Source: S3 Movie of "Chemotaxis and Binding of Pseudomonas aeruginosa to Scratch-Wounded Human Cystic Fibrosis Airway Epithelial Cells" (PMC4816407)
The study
The authors grow the human cystic fibrosis bronchial line CFBE41o- on coverglasses, add P. aeruginosa, scratch the cells with a needle and film both by confocal and DIC microscopy. They test the roles of bacterial chemotaxis, flagella and pili.

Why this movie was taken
This coverslip had been wounded once and left for 1 h before bacteria were added. It was then moved to a new region, which is scratched during the recording with wild-type PAO1-GFP bacteria present (about 2 per cell). Single overlay view: DIC (grey); fura-2 (blue), retained by intact cells, its signal at this excitation also falling when cytosolic calcium rises; propidium iodide (red), entering nuclei of dead or damaged cells; bacteria (green). Bare glass surrounds the cell islands. 20x objective, focused about 2–5 µm above the cells; one image every 20 s according to the methods. No clock or scale bar is visible.

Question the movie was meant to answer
How are the bacteria distributed, and how do they move, before and after a fresh scratch, near the wound and away from it?

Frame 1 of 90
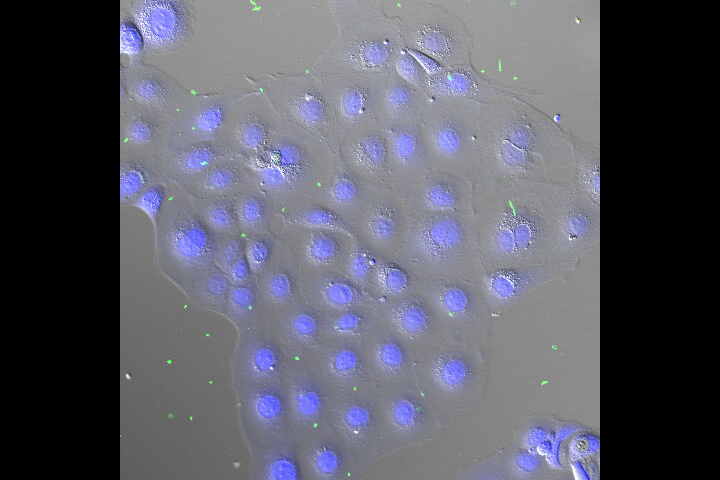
The cystic fibrosis bronchial cells form a flat, largely one-cell-thick island on glass, and their plasma membranes are intact. They hold fura-2, strongest over the nuclei, where these spread cells are probably thickest, and no nucleus shows clear propidium iodide. Thin margins extend onto bare glass, and a closely apposed pair may be recently divided daughters. Basal calcium cannot be read from one image, since fura-2 signal also depends on cell thickness and loading.

PAO1-GFP bacteria are sparse and scattered over both cells and glass, mostly singly, with no accumulation along the island's free edge. A small GFP signal does lie among irregular, rounded material between cells, possibly a local attachment site. Several bacteria appear as elongated or broken streaks, probably because they swam during the scan; compact spots may be slower or attached. The focal plane sits above the cells, so this undercounts the population.

In other work, P. aeruginosa swims with a single polar flagellum, biases its reversals by chemotaxis, and crawls on surfaces with type IV pili. A scratch should rupture cells, spilling their contents and exposing damaged surfaces. The experiment asks whether bacteria then redistribute toward the wound. This frame is the unwounded baseline here, although the coverslip's earlier scratch could already have conditioned the bacteria.

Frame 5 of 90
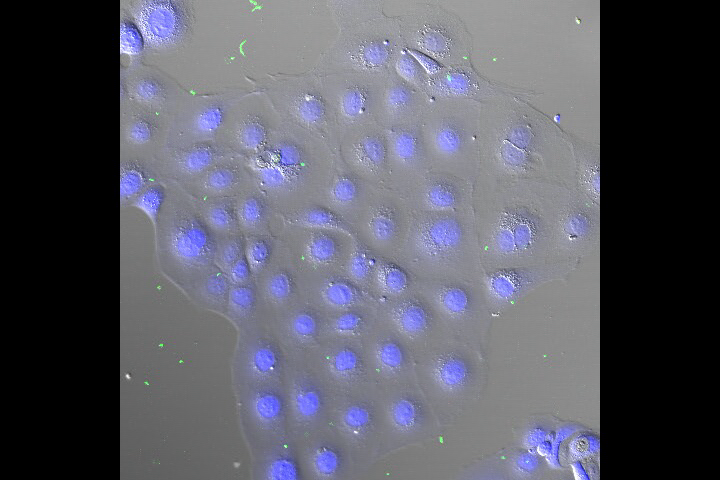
The epithelium is still resting and unwounded, while the bacteria above it divide into at least three motility states. Over roughly 80 s, island edges and cell contacts hold and fura-2 shows no abrupt drop, so there is no sign of injury or a large calcium rise.

Most PAO1 cells change position between images. Long straight or curved streaks appear in single images over both cells and glass, as expected from flagellar swimmers crossing during the scan. Over the glass beside the island, several compact bacteria instead shift slowly in roughly the same direction, outward from the cells. That shared heading suggests passive drift in the medium rather than chemotaxis, so compactness alone does not mean attachment.

A few bacteria stay put: a small group on glass, one at the island's free margin, one on a cell, and the signal in the rounded material, strengthening the case for attachment there. None of these sites visibly recruits more, so intact cells and free edges are not attracting a crowd.

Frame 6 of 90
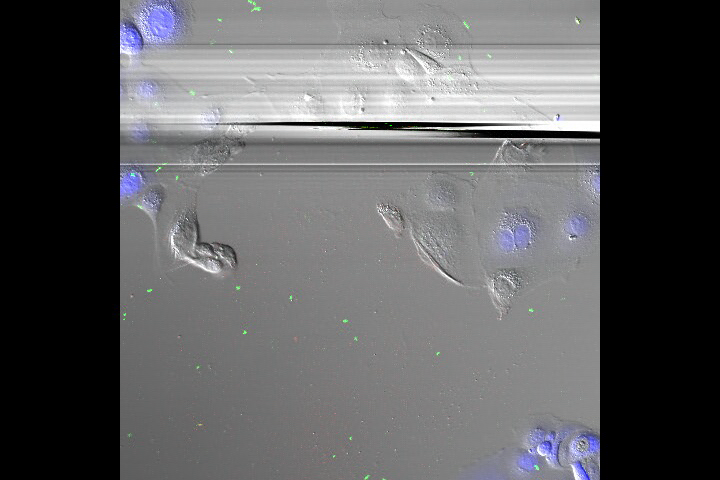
The needle is tearing through the island, turning an intact epithelium into a wound within one imaging interval. Much of its centre and lower half is gone, leaving debris-strewn glass, folded sheets and isolated cell remnants, while the DIC banding shows the needle crossing during the scan. The rounded material that held bacteria has gone too.

Torn cells have lost fura-2, as expected if ruptured membranes leak dye. Attached cells beside the wound are dim or dark, and even the paired-nucleus cell has lost about a quarter of its signal, with a similar fall in the distant island clear of the needle's path. A fall in cells that were not touched is more likely a calcium rise set off by the injury than leakage; in the cells at the wound edge this single excitation cannot separate the two, and DIC glare complicates the upper cells. Nuclei show little propidium iodide beyond faint traces on remnants, probably because it needs time to enter and bind DNA.

PAO1 remains scattered, including over the bared glass, and does not yet crowd the remnants. A few stationary bacteria on distant glass and the free margin stayed put, supporting firm attachment.

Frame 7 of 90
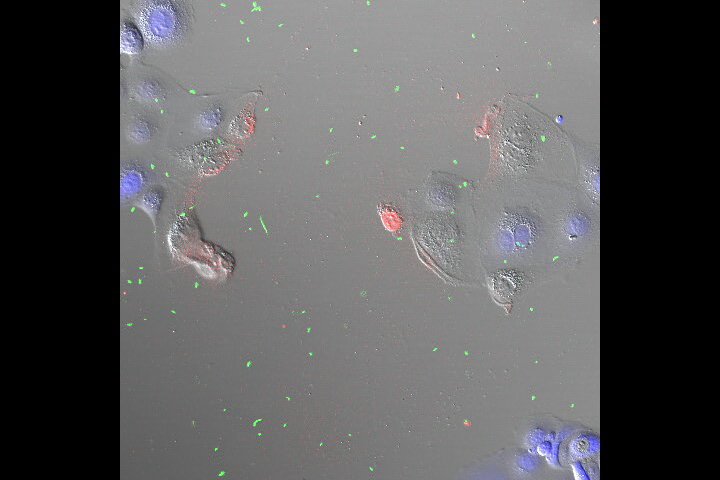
The scratch is now complete, and the ruptured cells are taking up propidium iodide. The upper cells seen in the last scan have been swept away, leaving a wide lane of glass between two torn margins. The isolated remnant's nucleus fills with the dye within about one interval. Fainter, diffuse signal marks the folded sheet, shreds and cut edges, probably propidium iodide bound to exposed RNA or spilled DNA.

Several attached cells along both margins have little fura-2, yet their nuclei exclude propidium iodide. The large dim cell and the granular cell below it are down to the level of bare glass, which favors dye escaping through small lesions; the granular cell just above keeps about a tenth of its signal, so a calcium rise could contribute. The paired-nucleus cell has dimmed further, to a little over half, and a cell in the intact upper-left group has lost over a quarter. A calcium rise spreading from the wound probably explains this: in scratched breast cancer cells, released ATP carries such a wave to neighbors [PMC5982755].

More PAO1 are visible, but across the whole field, including distant glass. Needle-driven mixing or a focus shift explains that better than chemotaxis. The stained remnant and edges have no crowd yet. A few bacteria on glass and the free margin stayed attached through the scratch.

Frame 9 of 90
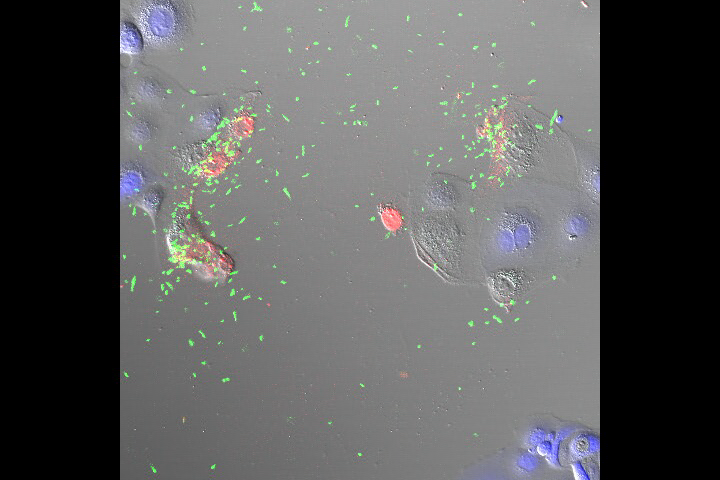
PAO1 is now massing on the damaged cells, within about 40 s. The rise begins broadly in frame 8, then concentrates on the folded sheet, the two injured cells at the left margin and the torn edge of the upper right cell. Growth is far too slow to explain this, so bacteria must be arriving from the surrounding medium and from above the focal plane.

Loose halos of bacteria extend over glass beside these sites, while distant glass and fura-2-retaining cells stay sparse. That favors chemotaxis toward leaked cell contents, probably followed by attachment to exposed material; random swimmers trapped on sticky debris, or residual flow, could contribute.

The left pair's nuclei have filled with propidium iodide, showing that their membranes failed. Yet the brightly stained remnant has few bacteria, so nuclear staining alone does not predict recruitment; it may have already lost its attractants. The dim lower right cells still exclude propidium iodide and attract few, apart from a small group near one torn tip.

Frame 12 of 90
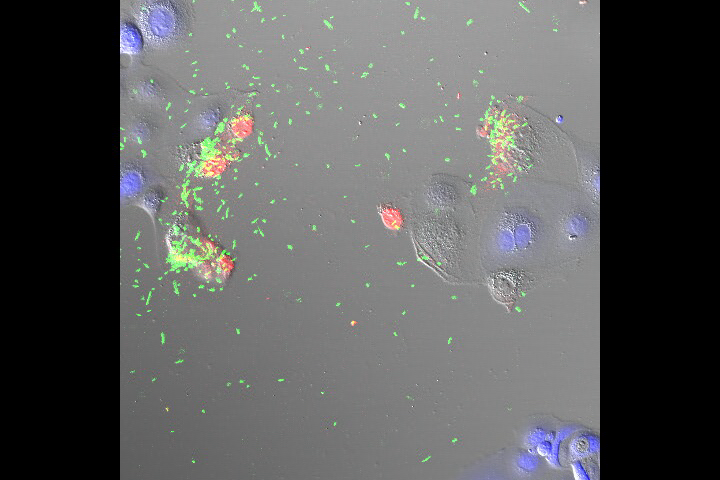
PAO1 is passing from loosely gathering around the damaged cells to packing onto them. The halo over glass beside the torn upper right cell thins while bacteria cover its damaged edge and extend onto its granular cytoplasm. At the left margin, a patch forms within about 20 s and persists on a granular cell pressed against the injured pair. This cell lost its fura-2 at the scratch, but its own nucleus still excludes propidium iodide, so bacteria are packing onto a cell whose barrier has not fully failed. Another patch holds on one end of the folded sheet, and bacteria bridge the debris between them. Swimmers arriving and then sticking would explain this. Pili are probably not needed for the gathering, since pilus-less PAK bacteria also crowd a wound in a companion movie. Individuals around the clusters still rearrange, so not all are attached.

The folded sheet's far end takes up more propidium iodide, as its nuclear material becomes exposed to the dye. The brightly stained remnant remains sparsely occupied, and adjacent fura-2-retaining cells draw no crowd. The lower right cells still exclude propidium iodide, and the group near their torn tip has largely dispersed, so that gathering was transient. The paired-nucleus cell has regained most of its fura-2 signal, as expected of a passing calcium rise.

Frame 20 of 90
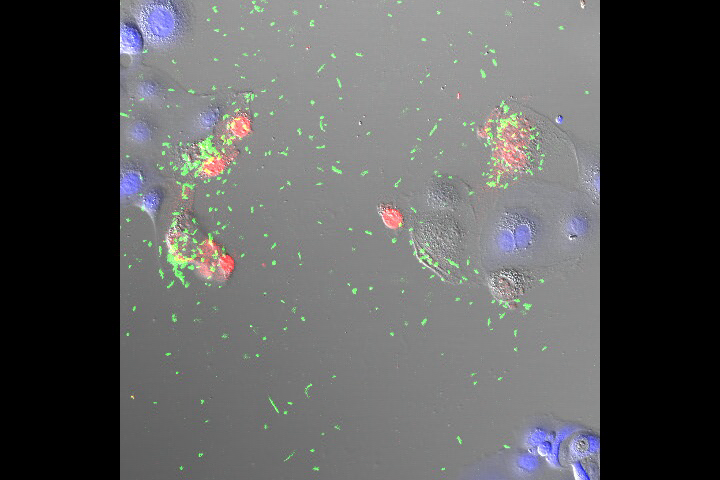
PAO1 recruitment is being redistributed: the early crowds on the left-hand debris loosen while bacteria settle at other injured sites. The folded sheet stays densely occupied through about frame 16, then thins, and the bridge largely empties. The patch on the left granular cell peaks around frame 14 and eases only modestly. The packing noted earlier was thus partly reversible, perhaps because leaked attractants are diluting, though bacteria moving below focus would look similar. On the torn upper right cell they spread inward and line a widening propidium iodide area, leaving its thin outer lamella almost bare.

From frame 13, bacteria also collect along the folded margin of the large dim cell, although its nucleus still excludes propidium iodide, so a sublethally injured edge can recruit them. The left granular cell's nucleus, under its patch, now shows the first faint propidium iodide. Faint stain also appears in the granular cell below the large dim cell, with bacteria again near its torn tip.

The small tailed cell beside the left wound regains about half its fura-2 signal, and two dim cells behind the left wound regain some. Lost dye could not return this way, so they probably had a calcium rise that is now recovering, later than in the paired-nucleus cell. The right-hand cells that stay dark more likely lost their dye.

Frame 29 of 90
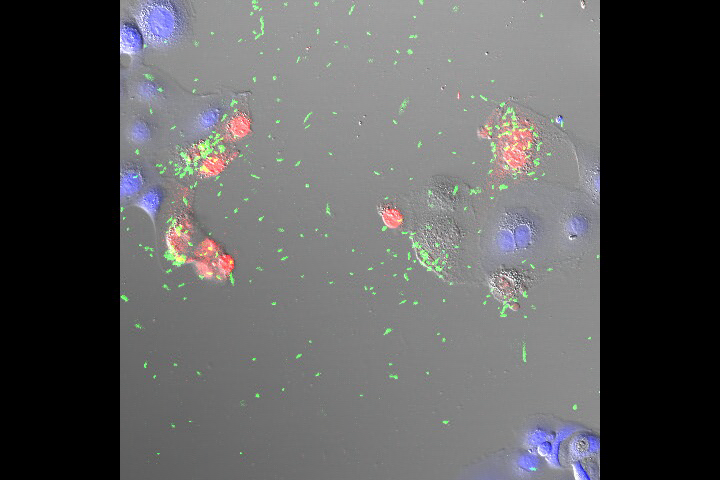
Recruitment is shifting from early crowds to selective occupation of particular injured surfaces. Over about 3 min the folded sheet loses most of its loose halo of PAO1, while a compact cluster persists in its lower fold and propidium iodide spreads through its previously weakly stained end. The left granular cell stays densely covered through about frame 26 before thinning somewhat, and its nucleus gains propidium iodide, so this crowd preceded clear membrane failure by minutes. Fading attractant gradients could release swimmers while attached bacteria remain, although loss from focus is possible.

On the large dim cell, bacteria spread inward from the folded margin, probably by surface crawling or fresh landings; its nucleus still excludes propidium iodide. The granular cell below stains more clearly and bears a stained bleb, consistent with progressive membrane failure, with bacteria around its torn tip. Whether they contribute to that damage is unknown.

The small tailed cell regains nearly all its fura-2 signal, and the dim cell beside the injured pair is following, supporting calcium recovery. Intact cells still attract only scattered visitors.

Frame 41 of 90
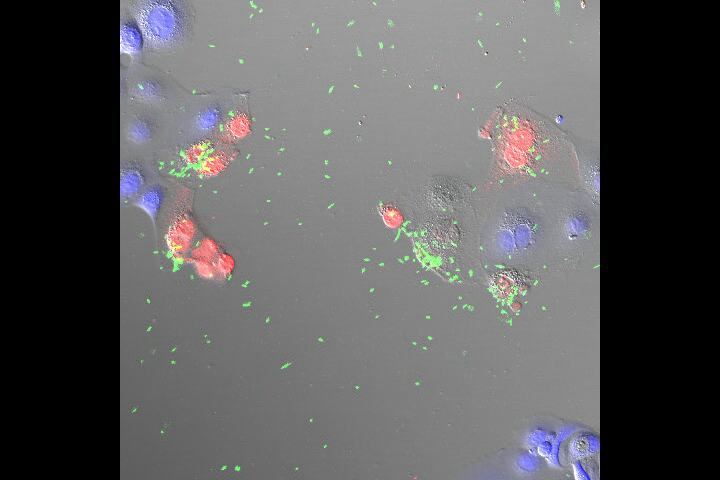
PAO1 is moving its main foci from cells that died early to cells that are failing later. Over about 4 min, bacteria become sparse on the torn upper right cell, uncovering two strongly propidium iodide-stained nuclei, while weaker stain extends into its outer lamella. The folded sheet keeps only a small cluster. The left patch thins by about a third but stays dense on the granular cell, whose nucleus roughly doubles its propidium iodide signal and now stands out beside the two that filled earlier.

On the large dim cell, the marginal band thickens and rearranges into a tighter cluster by the end. Faint propidium iodide specks now appear over its granular centre, suggesting that its barrier is beginning to leak. The granular cell below stains more strongly, and bacteria spread from its tip over its body, mainly late in the interval. Fresh leakage probably draws or holds them as older sources run down; whether bacteria hasten the leakage is unresolved, since the needle damaged these cells first.

Bacteria over glass are fewer, perhaps through capture, dispersal or loss from focus. Neighbouring fura-2-retaining cells still gather no crowd.

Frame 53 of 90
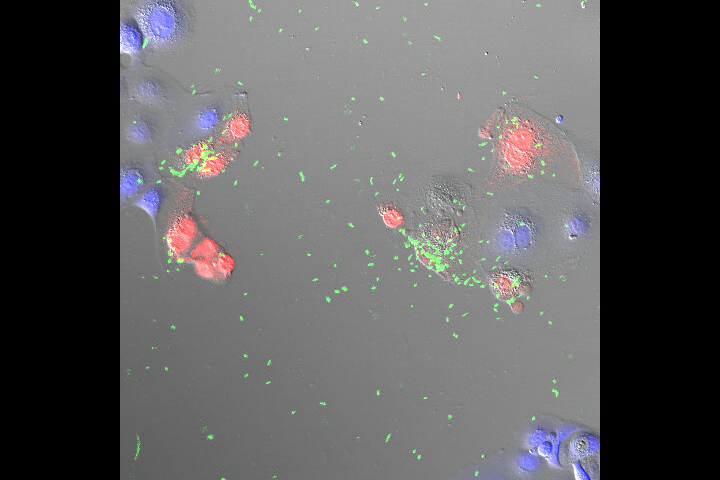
The large dim cell is now failing more openly and has become the main focus of PAO1 on the right margin. Over about 4 min its granular centre and folded margin gain propidium iodide, and small blebs appear beside it, consistent with slow membrane failure rather than the abrupt rupture of the first torn cells. The granular nuclear region just above still excludes the dye, so the damage remains local.

The bacterial cluster loosens from the fold, spreads toward the staining centre, then gathers again near the fold. Because its members keep rearranging, it is a dynamic population of arriving, crawling and departing bacteria, not yet a fixed colony. By the end more bacteria also lie over the adjacent glass, compatible with attraction to fresh leakage.

Older sites diverge: the folded sheet loses most of its remaining cluster and the granular cell's torn tip thins, but the left granular cell keeps its dense patch while its nucleus stains further. The paired-nucleus cell, though next to the crowd, keeps fura-2 and receives only scattered visitors, so proximity alone does not cause accumulation.

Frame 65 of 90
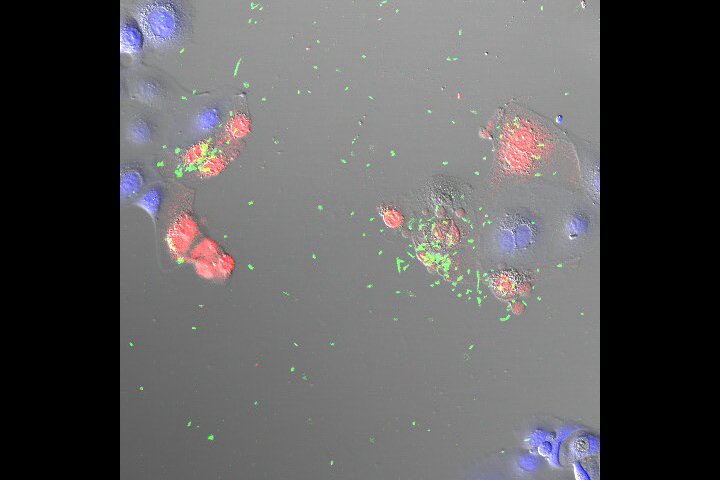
The large dim cell's barrier keeps failing, and PAO1 stay concentrated there while following the damage inward. Over about 4 min its central nucleus becomes clearly outlined by propidium iodide. The neighbouring blebs swell modestly and take up the dye too, probably through RNA in leaky cytoplasm. The granular region above remains unstained; it had its own nucleus before the scratch, so it is probably a separate cell whose barrier still excludes the dye.

The bacterial band loses its arm toward the stained remnant, while a dense core persists at the lower fold and more individuals reach the stained nucleus. Swimmers still streak past, and the loose halo over the lower margin changes from image to image. Continuing exchange around a core fits this better than growth in place; fresh leakage could sustain it, though sticky exposed surfaces could also retain chance arrivals.

The left granular cell, whose nucleus now stains as fully as its neighbors', keeps its patch, with fewer stragglers by the end, while the folded sheet holds only a few bacteria. The paired-nucleus cell keeps most of its fura-2 and receives only brief visitors, so selectivity for damaged cells persists.

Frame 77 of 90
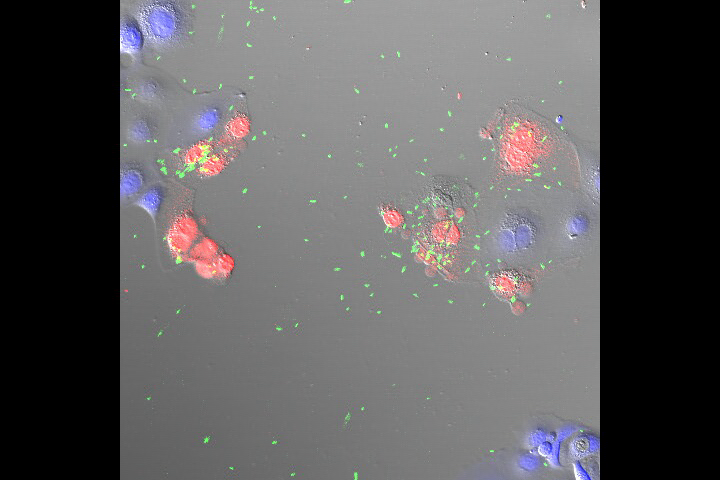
The large dim cell is now losing its crowd of PAO1 even as its membrane failure advances. Over about 4 min propidium iodide brightens in its central nuclear region, now clearly two-lobed or two closely apposed nuclei, and the blebs along the fold swell and stain. Meanwhile the dense bacterial core breaks into small groups and then scattered individuals, mostly after about frame 69, so much of it was reversibly held. The left patch persists in the same images, so a general focus shift or GFP loss is unlikely.

The torn upper right cell followed a similar sequence: bacteria gathered, stain deepened, then the crowd thinned. Small diffusible attractants probably run out while DNA keeps binding dye, so staining records accumulated damage rather than current attraction. The cells in the companion movie of an hour-old wound fit this, since their stained nuclei draw no comparable crowd.

Bacteria spread thinly over the granular region above, which still excludes propidium iodide. The paired-nucleus cell keeps most of its fura-2 and gains no lasting cluster, and no new focus forms.

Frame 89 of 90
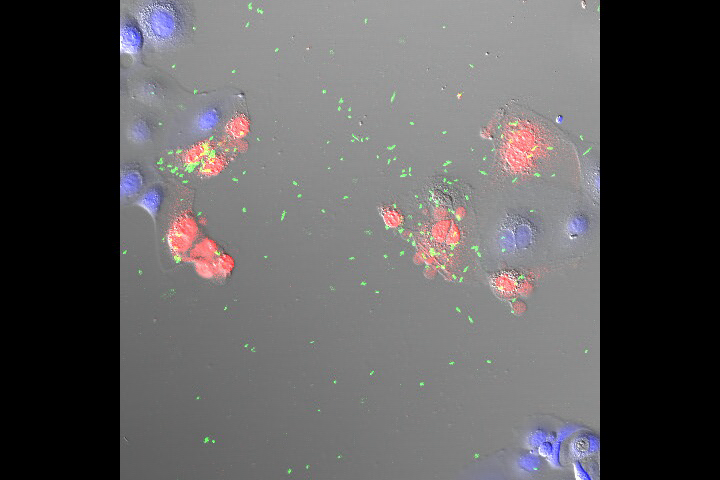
The large dim cell is in late membrane failure, and its remaining PAO1 form a loose, shifting population rather than a packed cluster. Over about 4 min propidium iodide deepens across its cytoplasm and nuclear region, and the blebs along its fold and below the granular region stain more strongly. Meanwhile bacteria on the fold keep thinning and rearranging.

From about frame 83, bacteria gather around the still unstained granular region and over the glass beyond it, most visibly in frames 85–87, then spread out somewhat. Their positions change between images and few pack onto the surface, so they are probably mostly swimmers. They may be sensing small molecules leaking before propidium iodide can enter, as happened at the folded margin and the left granular cell earlier, but bacteria dispersing from the old core would look similar.

The left granular cell still holds its patch though its nucleus stained fully minutes ago, showing that retention differs among dead cells. Cells that retain or have regained fura-2 still gather no crowd. The paired-nucleus cell now has about two thirds of the signal it had after recovering, and one thin left-hand cell that had partly recovered is fading again. Slow dye loss, bleaching or calcium could cause that, but both exclude propidium iodide.

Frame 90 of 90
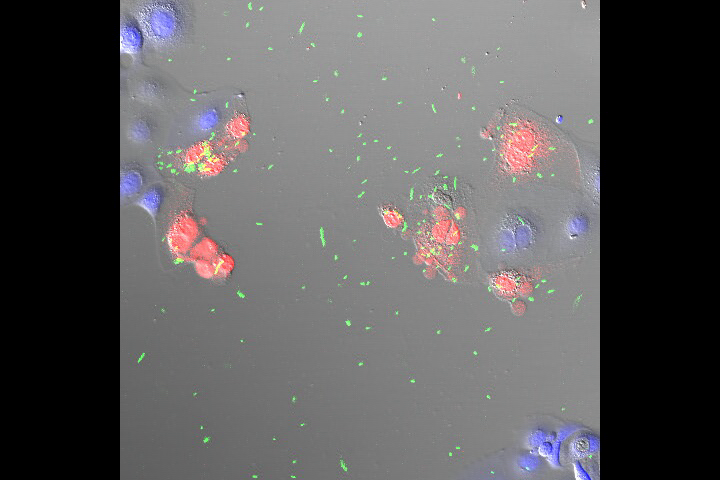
The injured epithelium does not visibly change over this last 20 s, while PAO1 keep exchanging around it. Propidium iodide and fura-2 patterns hold: the granular region still excludes propidium iodide, and the paired-nucleus cell keeps most of its fura-2. Most bacteria over the open glass occupy new positions, and several appear as long streaks, so flagellar swimming is still active about half an hour into the recording. A loose population remains between the wound margins and around the granular region, without packing onto it.

The left granular cell keeps its patch, the folded sheet a small lower cluster, and a few bacteria on distant glass stay put, consistent with attachment. Across the movie, PAO1 went from scattered to concentrated on particular damaged cells, then partly dispersed. Chemotaxis toward leaked molecules plus selective retention probably explains this. Wild-type bacteria alone cannot separate the two, but in companion movies bacteria lacking chemotaxis signaling or the amino-acid receptors PctA, PctB and PctC form no crowd at a fresh wound, while pilus-less bacteria do. That makes guidance necessary for gathering, and leaves what holds the lasting patch open.

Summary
CFBE41o- cells hold fura-2 and exclude propidium iodide while intact; PAO1-GFP above them swim, drift or attach. Before the scratch (0–80 s), bacteria were sparse and scattered over cells and glass. The needle tore the island at about 100–120 s, a ruptured remnant's nucleus stained within about one image interval, and fura-2 dipped and recovered in cells well away from the wound, probably a calcium wave. By about 2.7 min bacteria were massing on the folded sheet, the injured left group and the torn upper right cell, too fast for growth. Two crowds formed on cells that had lost fura-2 but still excluded propidium iodide: a left granular cell from about 3 min, and the large dim cell's folded margin from about 4 min. Both then failed slowly. The large dim cell was the main focus between about 13 and 22 min, then lost most of its crowd by about 25 min. The left patch shrank to about a third of its peak but persisted to the end (about 30 min), while bacteria over the glass kept swimming. Chemotaxis to leaked attractants, plus selective retention, probably explains this.

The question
Largely answered for distribution: PAO1 were scattered before the scratch (frames 1–5), then concentrated on particular damaged cells (frames 9–29), with the focus later moving to a slowly failing cell (frames 41–65) and loosening (frames 77–90). Intact fura-2-retaining cells, even beside a crowd, and distant glass gained no comparable crowd. So bacteria on a coverslip wounded more than an hour earlier still responded to a fresh wound. Motility is less clear: streaks show swimming before and after, near and far, and some bacteria stayed put, but 20 s intervals prevent tracking, so directed swimming and crawling are inferred.

Companion movies help with cause. Bacteria lacking chemotaxis signaling, or the receptors PctA, PctB and PctC, form no crowd at a fresh wound, so needle mixing and passive capture are not enough; these receptors sense amino acids and related compounds [PMC6974571]. Pilus-less bacteria still crowd the wound. At an hour-old wound, wild-type bacteria gather little around propidium iodide-stained nuclei. One focal plane and a single scratch still limit this movie.

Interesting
1. PAO1 crowded the left granular cell and the large dim cell's margin minutes before clear nuclear propidium iodide staining. Small molecules may leak through lesions that pass fura-2 before the larger or slower staining shows. Timing is fairly certain, cause is not. Test: film faster with a smaller leak tracer, comparing the chemotaxis mutants at the same cells.

2. Most crowds disperse while staining deepens, yet the left patch persists after its host's nucleus has stained fully. Attractants may run out, with retention depending on exposed material such as DNA or matrix. Dispersal is fairly certain, mechanism speculative. Test: z-stacks, DNase, and fresh lysate from a micropipette.

3. Dim cells diverge. The paired-nucleus cell fell to a little over half its fura-2 signal and recovered within about 2 min; the small tailed cell and the dim cell beside the injured pair took about 6 to 15 min. These are probably calcium rises that lasted longer at the wound edge. The granular cell above the large dim cell, separate in frame 1 with its own nucleus, fell at the scratch to about a tenth and faded to background by about 9 min, but still excluded propidium iodide at the end. It probably leaked dye selectively; I am fairly sure of recovery, less sure of that. Test: ratiometric fura-2 imaging, with and without extracellular calcium or bacteria.

